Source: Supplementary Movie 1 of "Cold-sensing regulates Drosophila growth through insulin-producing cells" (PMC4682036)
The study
The authors rear fruit flies at 25 or 18 °C and test what insulin-producing cells (IPCs, a group of neurons in the central brain) and temperature-sensing neurons have to do with body size and growth.

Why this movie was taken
To record IPCs directly while temperature is changed. An early third-instar larva (dilp2-Gal4/+;UAS-GCAMP6.0/+) expresses the calcium sensor GCaMP6.0 in IPCs (brighter when calcium rises). The posterior half was removed and the rest held under a coverslip on a temperature-controlled stage. One greyscale panel, wide-field fluorescence, 20x objective, showing two clusters of IPC cell bodies, one on each side of the brain. Other structures in view are not identified by the paper. The number at top left is temperature in °C, not time: 25.5 in the first frame, 25.0 in the last; the text gives a decrease from 25.5 to 18 °C. Images were acquired at 2.56 per second and the movie is described as real-time; many frames in the file are repeats. No clock or scale bar.

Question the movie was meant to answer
Does calcium in the IPCs change when temperature changes, and if so when and in which cluster?

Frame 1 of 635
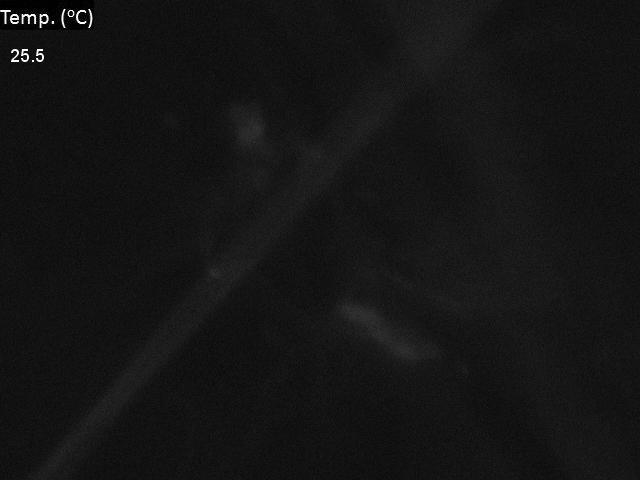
The insulin-producing cells (IPCs) sit here as two small groups of neurosecretory neurons, one in each brain hemisphere, at 25.5 °C; a single frame cannot yet say whether they are firing. From other work, the 14 larval IPCs make insulin-like peptides (Dilp2, 3 and 5) and send axons to the ring gland and aorta (PMC3775311), where the peptides enter the haemolymph and drive growth of distant tissues. Electrical firing opens voltage-gated calcium channels, and the calcium that enters triggers release of peptide-filled vesicles, so GCaMP in the cell bodies reports activity that probably accompanies secretion, not secretion itself. Cooling could reach the IPCs through temperature-sensing neurons that signal to them, or act on the IPCs directly; this recording alone cannot separate the two.

Now GCaMP stands clearly above the surrounding tissue and about equally bright in both groups, one compact and the other drawn out into a row of somata that wide-field blur merges together. This gives a starting level for comparison, but it does not give an absolute calcium concentration, and depth or sensor expression also set the brightness. The long band running between the groups is unidentified, perhaps an autofluorescent midline tube such as foregut or vessel; its brightness offers a rough check against changes that are not specific to IPCs.

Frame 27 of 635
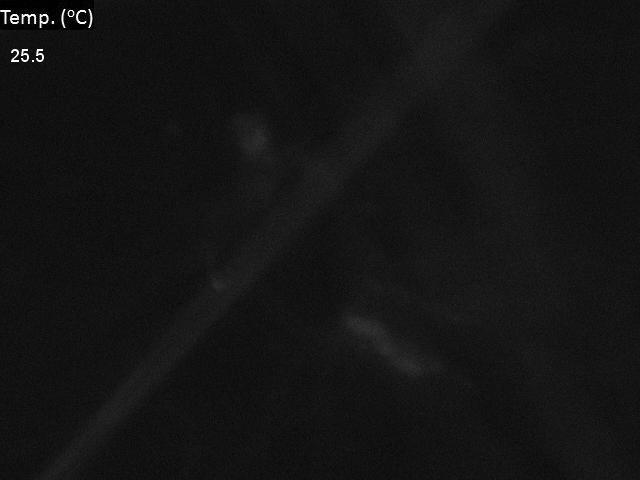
The IPCs stay quiet while the temperature holds at 25.5 °C: GCaMP remains faint in both groups, with no rise beyond frame-to-frame flicker. Neither group shows a large burst of calcium entry during this short stretch, which gives a warm baseline for comparison with cooling. It does not mean the neurons are silent, because sparse firing may raise calcium in the cell bodies too little to see, and blur could hide one active cell among its neighbours.

The tissue itself moves slightly. Both IPC groups and the midline band shift in nearly the same direction, so the preparation is being displaced as a whole, with no sign of the neurons moving on their own. Surviving body-wall or gut muscle may be pulling on the brain, or the tissue may be settling under the coverslip. Such motion can change focus, so a later calcium response should brighten the IPCs without brightening the band equally.

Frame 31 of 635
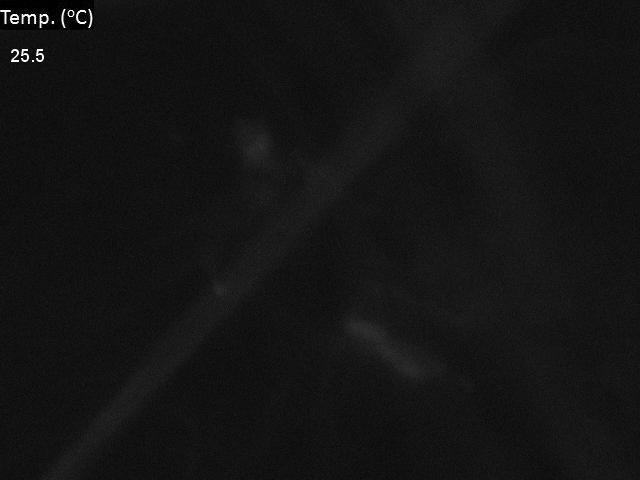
The IPCs remain at their warm resting level: at a steady 25.5 °C, GCaMP in both groups stays faint and neither brightens beyond flicker. The interval is very short, so it only extends the baseline. It rules out a large synchronous calcium rise, while sparse firing could still pass unseen.

The brain is displaced again, mostly after the first of these frames, and both IPC groups and the midline band travel in about the same direction. The compact group seems to move somewhat farther than the elongated one, which suggests that the soft tissue is bending or turning slightly as well as sliding. A pull from remaining muscle or gut could do this, as could relaxation under the coverslip; the frames do not show which. Because the two hemispheres may not move equally, they could also drift out of focus unequally, so a later one-sided brightness change would need to be checked against movement on that same side.

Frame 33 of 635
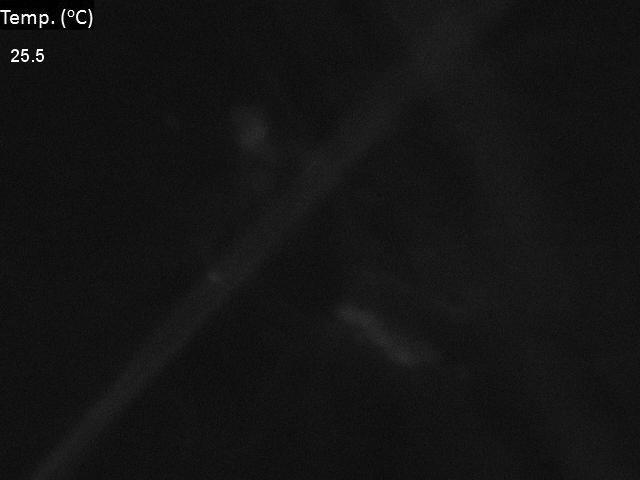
The IPCs stay at their warm resting level: at a steady 25.5 °C, GCaMP in both groups shows no rise beyond flicker. Calcium entry therefore shows no detectable change while the brain is jerked, so the displacement is not accompanied by a visible burst in either group.

The brain snaps back: both IPC groups and a small bright spot at the edge of the midline band jump together, opposite to the drift of the preceding stretch, by nearly the same distance and more than the last shift. Reversal argues against simple settling under the coverslip, which should keep going one way. A brief contraction of surviving pharyngeal, gut or body-wall muscle, or elastic recoil after a slow pull, fits better, though a slip of the preparation remains possible. The whole tissue slides with less sign of the bending suggested earlier. The spot keeps its place on the band, so it is probably attached there, but its identity is unknown.

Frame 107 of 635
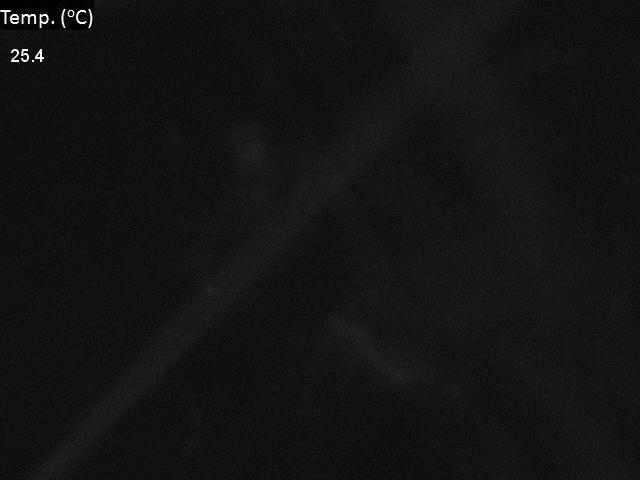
The IPCs show no calcium rise as cooling just begins. Over this stretch GCaMP fades by a little over a third in both groups, and most of that fading comes while the reading is still 25.5 °C; 25.4 appears only at the end. The decline therefore cannot be credited to cooling.

Falling calcium in the IPCs is possible, for example as cells recover from mounting or from the onset of illumination; sensor bleaching or loss of focus is also possible. The small spot attached to the midline band fades too, by about a quarter, while the faint specks beside the compact group and beyond the outer end of the elongated one dim only slightly. The IPC somata therefore lose more than their surroundings, but the movie cannot say why. Any later response must be judged against this sinking baseline.

The brain rebounds soon after its last snap, then drifts, snaps back once more by a smaller amount and drifts forward again. Such repeated jerk and return points to intermittent contraction with elastic recovery, and passive settling under the coverslip does not explain it alone.

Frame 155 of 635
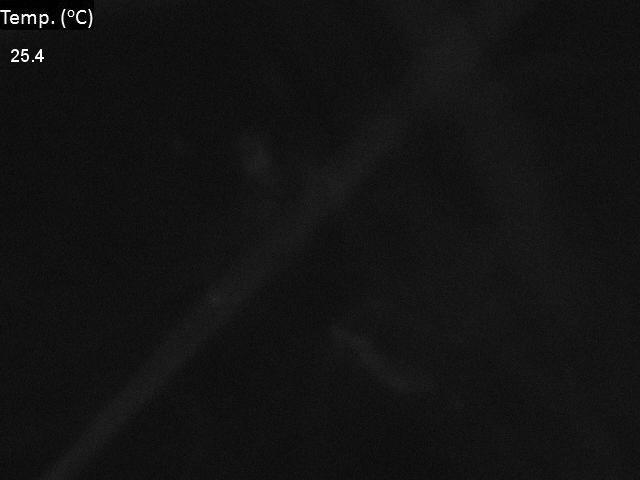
The IPCs still show no activation at a steady 25.4 °C: GCaMP sinks a little further in both groups, most clearly in the elongated one, with no transient rise. A cooling of only about 0.1 °C has therefore produced no detectable calcium entry, whether because the temperature-sensing input has not been driven enough or because any response is too small or delayed to see.

The brain keeps settling at first, then nearly stops about halfway through and perhaps edges back. The IPC signal goes on fading slightly after this, so sideways sliding alone does not explain the loss. The midline band and its attached spot change less than the IPCs, which makes a loss of excitation light unlikely. Sensor bleaching, slow defocus of the IPC layer or a real fall in resting calcium all remain possible. Since both hemispheres fade together, nothing yet suggests that one group is responding separately.

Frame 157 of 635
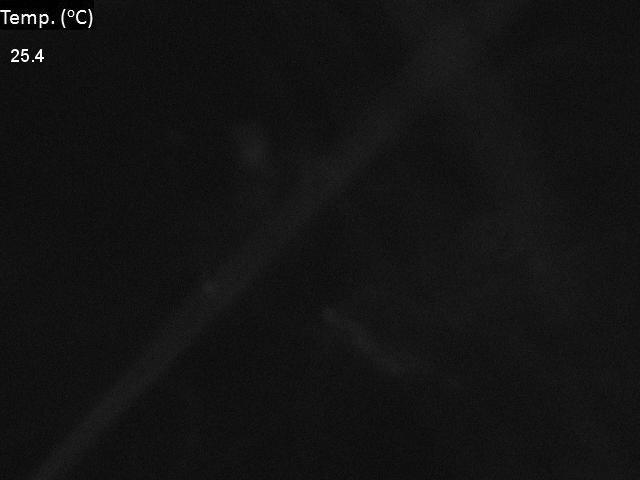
The IPCs remain at rest at 25.4 °C: GCaMP stays faint in both groups, with no rise beyond flicker, so a sudden jolt to the brain comes without a detectable burst of calcium entry.

After nearly coming to rest, the brain jumps again, with much of the displacement already present in the first new frame. Both groups and the spot on the midline band move the same way, but unequally: the elongated group goes farthest, the spot less and the compact group least. This graded movement suggests that the tissue turns or bends as it slides, and this time the compact group lags where earlier it led. Such an abrupt restart weakens slow settling as the only cause; a contraction of surviving muscle or gut, or a sudden slip under the coverslip, is more likely, though repeated frames may exaggerate the suddenness. The elongated group's inner end looks slightly crisper, probably through a small focus change, and should not be read as one cell activating.

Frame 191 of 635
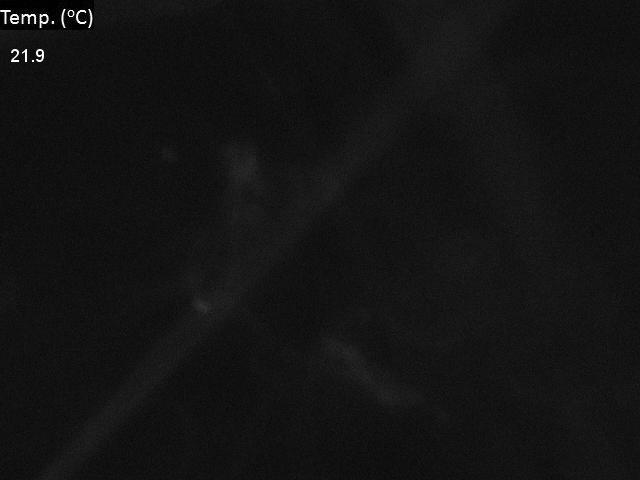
The IPCs have now met their first substantial cooling, from 25.4 to 21.9 °C, and GCaMP rises in both groups, by about half in the compact one and a third in the elongated one, with no burst yet. The compact group climbs fastest in the last frames, so cold-driven input may be starting to raise calcium. The small spot on the midline band and the speck lateral to the compact group brighten even more, roughly doubling, so a shift in focus through the tissue probably contributes. Faint strands now run from both groups toward the band and meet near its spot. They are probably IPC neurites, and the spot may be part of that meeting point; if so, its brightening could itself be calcium and it is not an independent focus control. The band hardly changes, which argues against a general cold effect on fluorescence.

The spot begins to brighten while the display still reads 25.4. That does not place it before cooling, because the display refreshes only at intervals and then drops 3 °C in one step, so the tissue may already have been cooling.

The brain springs back at once from its last jolt and then creeps. The brightening continues long after this return, so it does not simply follow the movement.

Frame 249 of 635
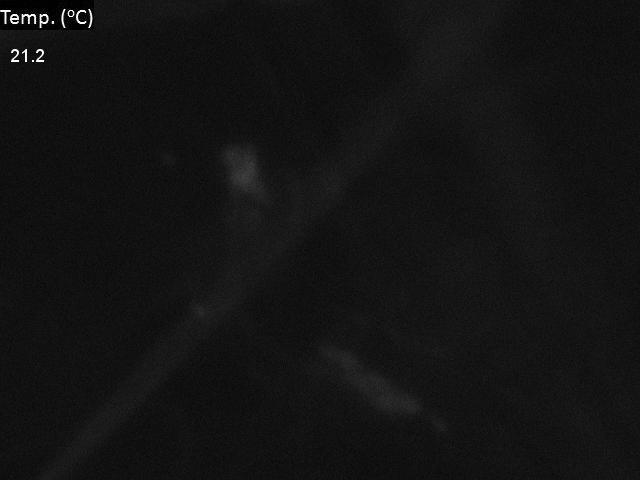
The compact IPC group now gives the first convincing calcium response. Its GCaMP climbs steeply while the reading is still 21.9 °C, passes half its rise before 21.7 appears, and peaks at 21.7 at about five times its level before cooling. It has lost about half of that rise by 21.2 °C. The elongated group stays flat through the compact group's rise, then brightens from late in the 21.7 °C reading and peaks near 21.4 °C at about 1.8 times its starting level, before falling partway by 21.2 °C. Its peak trails by about 20–25 frames, several seconds.

During the compact group's rise the spot on the band and the lateral speck barely change, and the band stays level, so neither focus nor a general cold effect on fluorescence explains a rise this large. The elongated group's response is less secure, because a speck at its outer end more than doubles as well; this speck may be an outlying IPC or neurite, or may have come into focus. The band's spot dims over the same stretch, which argues against whole-tissue refocusing.

Cold-activated input probably depolarises the IPCs and opens calcium channels, though direct cold sensitivity remains possible. The stagger suggests that each hemisphere's group can be recruited separately. The compact group's decline while still cool could reflect adaptation, calcium clearance or slower cooling, with some defocus. Its small rise at 21.9 °C was probably the response's onset.

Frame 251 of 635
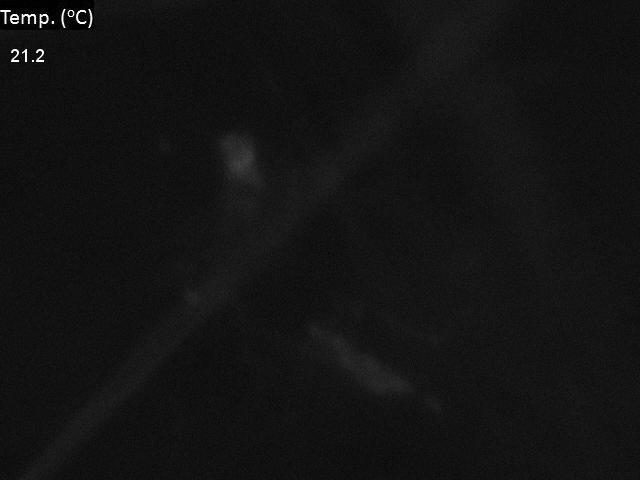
The IPCs hold their partly decayed cold response at 21.2 °C: GCaMP stays above background in the compact group and weaker in the elongated one, with no new rise in either. The brain jolts again, yet no detectable burst of calcium entry accompanies it. As with the earlier jolt at 25.4 °C, this makes simple mechanical stimulation a poor explanation for the compact group's rise during cooling, although a delayed effect would be missed here.

The movement is graded as before: the elongated group travels farthest, the spot on the midline band less and the compact group least. The return of this pattern suggests that the tissue is being turned or bent about the same attachments, probably by intermittent contraction of surviving muscle or gut; repeated slipping under the coverslip is still possible. The band's spot and the one beside the compact group blur and dim, so focus has probably shifted too, and small changes in IPC brightness just after this jolt should not be read as calcium.

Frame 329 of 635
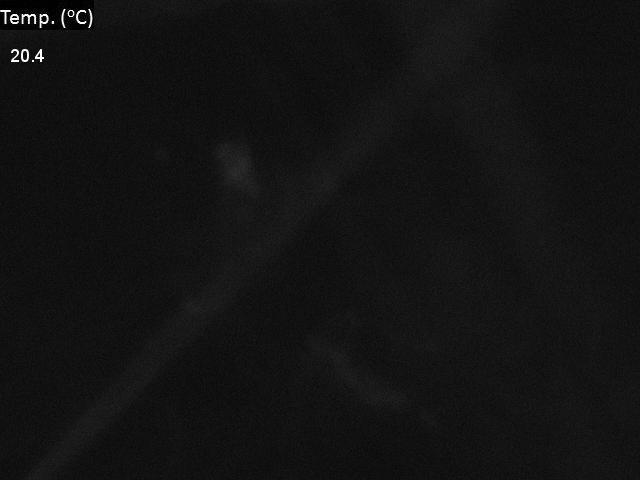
The IPCs' cold response runs down even though the brain is still cooling: GCaMP sinks gradually in both groups with no new rise. Most of the loss comes while the reading holds at 21.2 °C, and the further steps to 20.8 and 20.4 °C do not restore it. The elongated group is back at its level before cooling, while the compact group remains about 1.8 times above its own. If this decline is calcium, the IPCs responded transiently to cooling and their signal did not simply scale with cold. The temperature input or the IPCs themselves may have adapted, while pumps and exchangers cleared calcium from the cell bodies.

The fall is not secure, however. The spots on the midline band and beside the compact group fade too, so defocus probably contributes, with bleaching possible. The compact group's excess may be residual calcium or better focus.

The brain springs back over the first part of this stretch to nearly where it lay before the last jolt, then only creeps. This elastic return fits a transient muscle pull better than a lasting slip, and the IPC signal falls smoothly through it, so position alone does not set the signal.

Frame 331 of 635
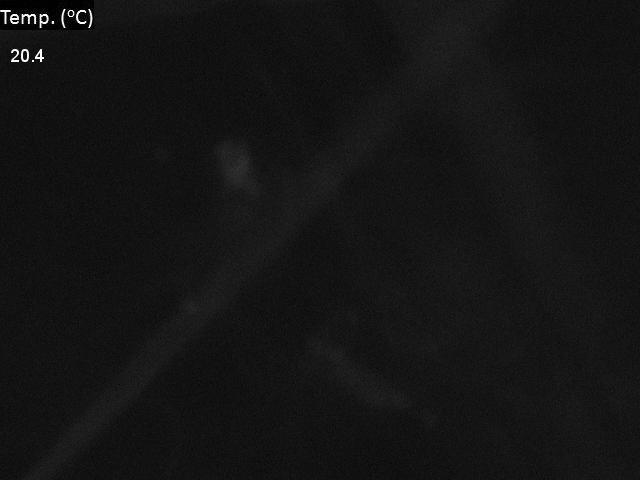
The IPCs show no new calcium response while the reading holds at 20.4 °C. Both groups look slightly brighter, but so does the whole field, including the dark tissue between them, in a single step; a change in illumination or recording is the likely cause, and the step should not be read as calcium entry in the neurons. The compact group stays the brighter of the two. The interval is too brief to say whether the slow run-down of the cold response continues.

The brain barely moves, and once the overall brightening is allowed for, neither group clearly changes shape. Nothing here indicates a tilt of the tissue or the recruitment of individual IPCs. Levels measured after this step are slightly raised relative to those before it, so later IPC signals will look a little higher than they are.

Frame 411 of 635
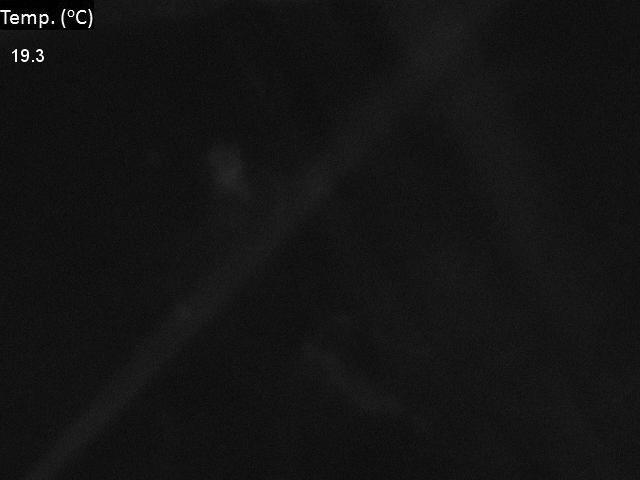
The IPCs do not mount a second calcium response as the reading falls in small steps from 20.4 to 19.3 °C. GCaMP keeps sinking gradually in both groups, with no rebound after any step; the compact group remains visible and brighter, while the elongated one nearly merges with background. Continued cold is thus not holding somatic calcium at its earlier peak, which fits a transient, adapting response. In other work, larval cool-sensing neurons of the dorsal organ respond mainly while temperature is falling. The IPCs' input may likewise have been driven most by the steep drop from 25.4 to 21.9 °C, with the peak lagging slightly, and too weakly by these gentler steps.

Calcium clearance is not the only explanation: the specks beside the compact group and beyond the elongated group also fade, so defocus or bleaching contributes. The brain creeps slowly, both groups and the band's spot moving together, consistent with passive settling and no muscle jolt.

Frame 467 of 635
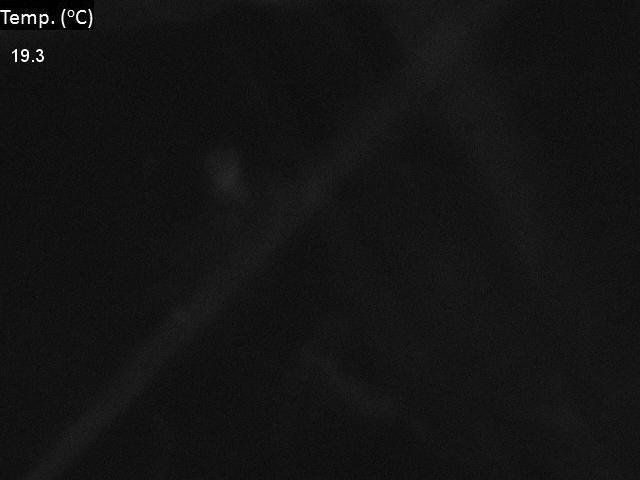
The IPCs show no renewed activation in steady cold: while the reading holds at 19.3 °C, GCaMP rises in neither group and slips only slightly. The compact group levels off still roughly 1.3 times above its level just before cooling, even allowing for the earlier whole-field brightening, whereas the elongated group is now below its own. Because the temperature is not falling, this stretch separates being cold from becoming colder, and cold alone evokes no visible new burst of calcium entry. That agrees with an input that adapts or responds mainly to cooling. The compact group's remainder could be a small sustained drive, slow recovery of calcium, or simply better focus than before cooling, so it does not show that the cells have gone fully quiet.

Defocus or bleaching probably accounts for part of the slight fading. Both groups and the spot on the midline band creep a short way together and edge back at the end, with no abrupt jolt.

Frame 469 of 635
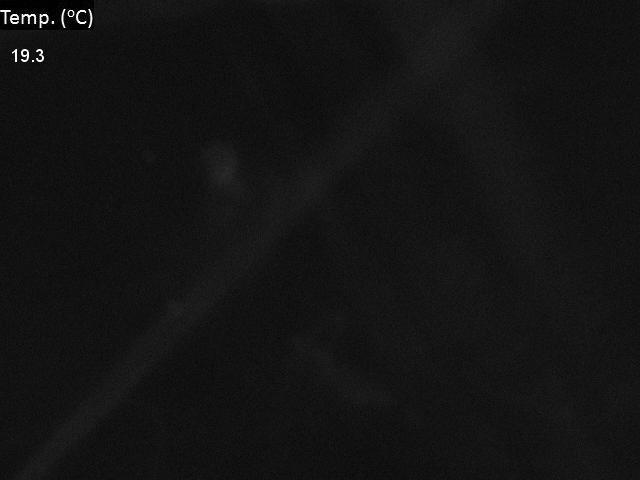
The IPCs show no renewed activation in steady cold: at 19.3 °C another jolt moves the brain, yet GCaMP shows no clear rise in either group. As in the earlier jolts, mechanical disturbance evokes no immediate calcium burst, although a response in the nearly invisible elongated group could be missed.

Much of the displacement is complete in the first new frame, after a long stretch of slow creep, and it runs back against that creep as earlier jolts did. The elongated group again travels farthest, while the compact group and the spot on the midline band move less and by similar amounts, so the tissue probably bends or turns about much the same attachments. An intermittent pull from surviving muscle or gut would explain this, and would mean contraction persists in the cold, but slippage under the coverslip remains possible.

The speck beside the compact group looks crisper, which may reflect a small focus change, but neither IPC group clearly changes shape, so nothing suggests individual IPCs switching on.

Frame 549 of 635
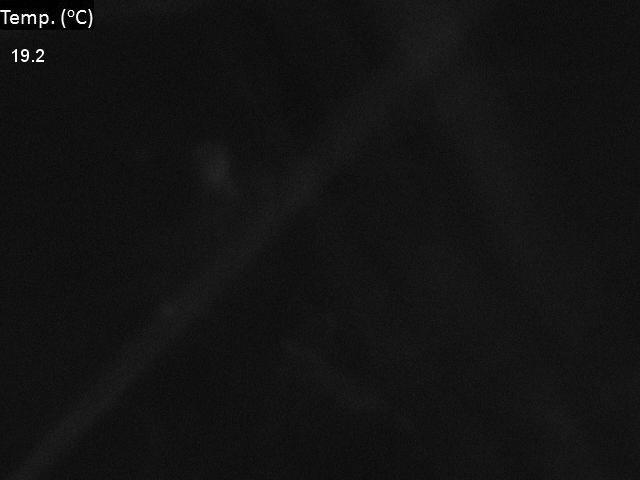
The IPCs show no renewed calcium response as the reading slips from 19.3 to 19.2 °C and then holds there. GCaMP in the compact group slowly loses about a tenth, and the elongated group thins to a faint streak. This extends the earlier result: prolonged cold, with almost no further cooling, evokes no visible new calcium entry. The compact group is now only slightly above its level just before cooling, so its response has nearly run out, through adaptation, calcium clearance or both. Low-level firing would be hard to detect with so little signal left.

The latest dimming is poor evidence of falling calcium on its own, since the specks beside the groups fade slightly too; defocus and bleaching may both contribute. The brain creeps mainly in the first half, then turns and drifts back along its older direction; both groups and the band's spot travel nearly together, consistent with gentle relaxation after the jolt.

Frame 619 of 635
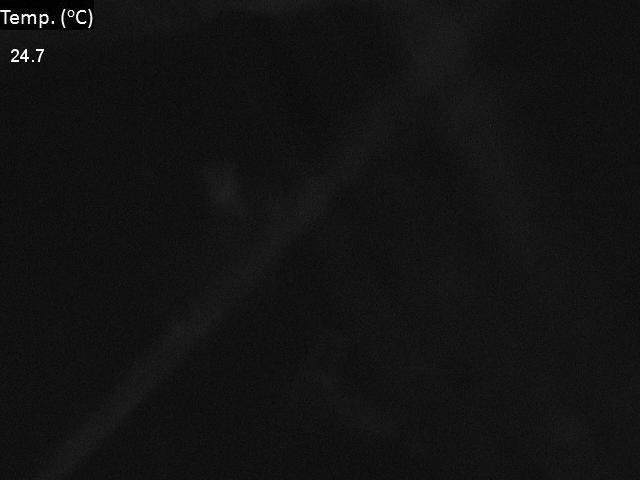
The IPCs do not answer warming with a calcium rise. As the reading climbs steadily from 19.2 to 24.7 °C, GCaMP in the compact group fades by about a fifth, roughly twice as fast as during the preceding cold, and the elongated group stays a faint streak. The warming spans nearly as many degrees as the earlier cooling, so the response probably depends on falling temperature, as expected if cool-activated neurons drive the IPCs and warming silences them; from other work, larval cool cells lose calcium on warming (PMC4851551). The comparison is uneven, though: sensor signal and focus had already declined, so a weak warm response could be missed.

The quicker fading begins with the warming and brings the compact group back to about its level before cooling, so it may include loss of residual cold drive. It is not firm evidence of inhibition, because the spot on the midline band also dims by about a tenth and warming itself can dim fluorophores.

The brain creeps slowly until about 24 °C, then shifts faster by 24.7 °C, with both groups and the band's spot moving together. Muscle pull, slippage or thermal movement of the mount could cause this; no calcium burst accompanies it.

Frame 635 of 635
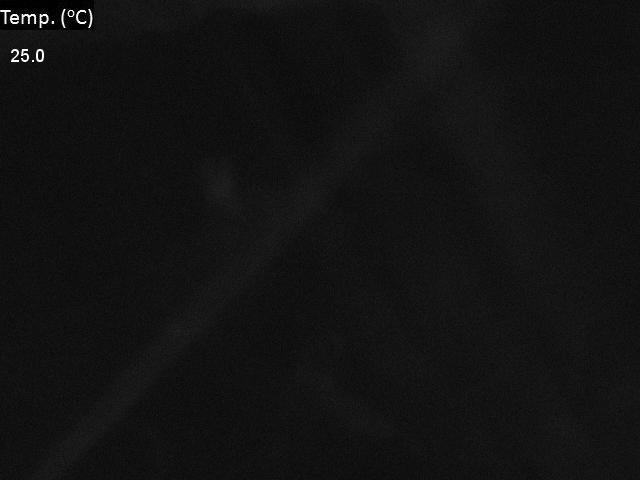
The IPCs end the recording quiet: as warming finishes at 25.0 °C, neither group shows a GCaMP rise beyond flicker. The compact group remains a dim patch, perhaps slightly dimmer at the end, and the elongated group a trace. Calcium was therefore not visibly raised by rewarming, which still fits an input driven mainly by falling temperature.

The preparation is back within half a degree of its start, yet both groups are far dimmer than when recording began, and the elongated group, once a visible row of cell bodies, barely stands out. Calcium below the original resting level is possible, but lost focus or bleached sensor is likelier. This weakens adaptation as the explanation for the whole run-down after the cold peak; the sharp, staggered rises between 21.9 and 21.4 °C remain the best evidence of a response.

The brain shifts slightly and then drifts back, a gentle rocking that fits weak muscle pull or elastic relaxation. One cooling cycle in one larva cannot show whether the response, or its left–right stagger, repeats.

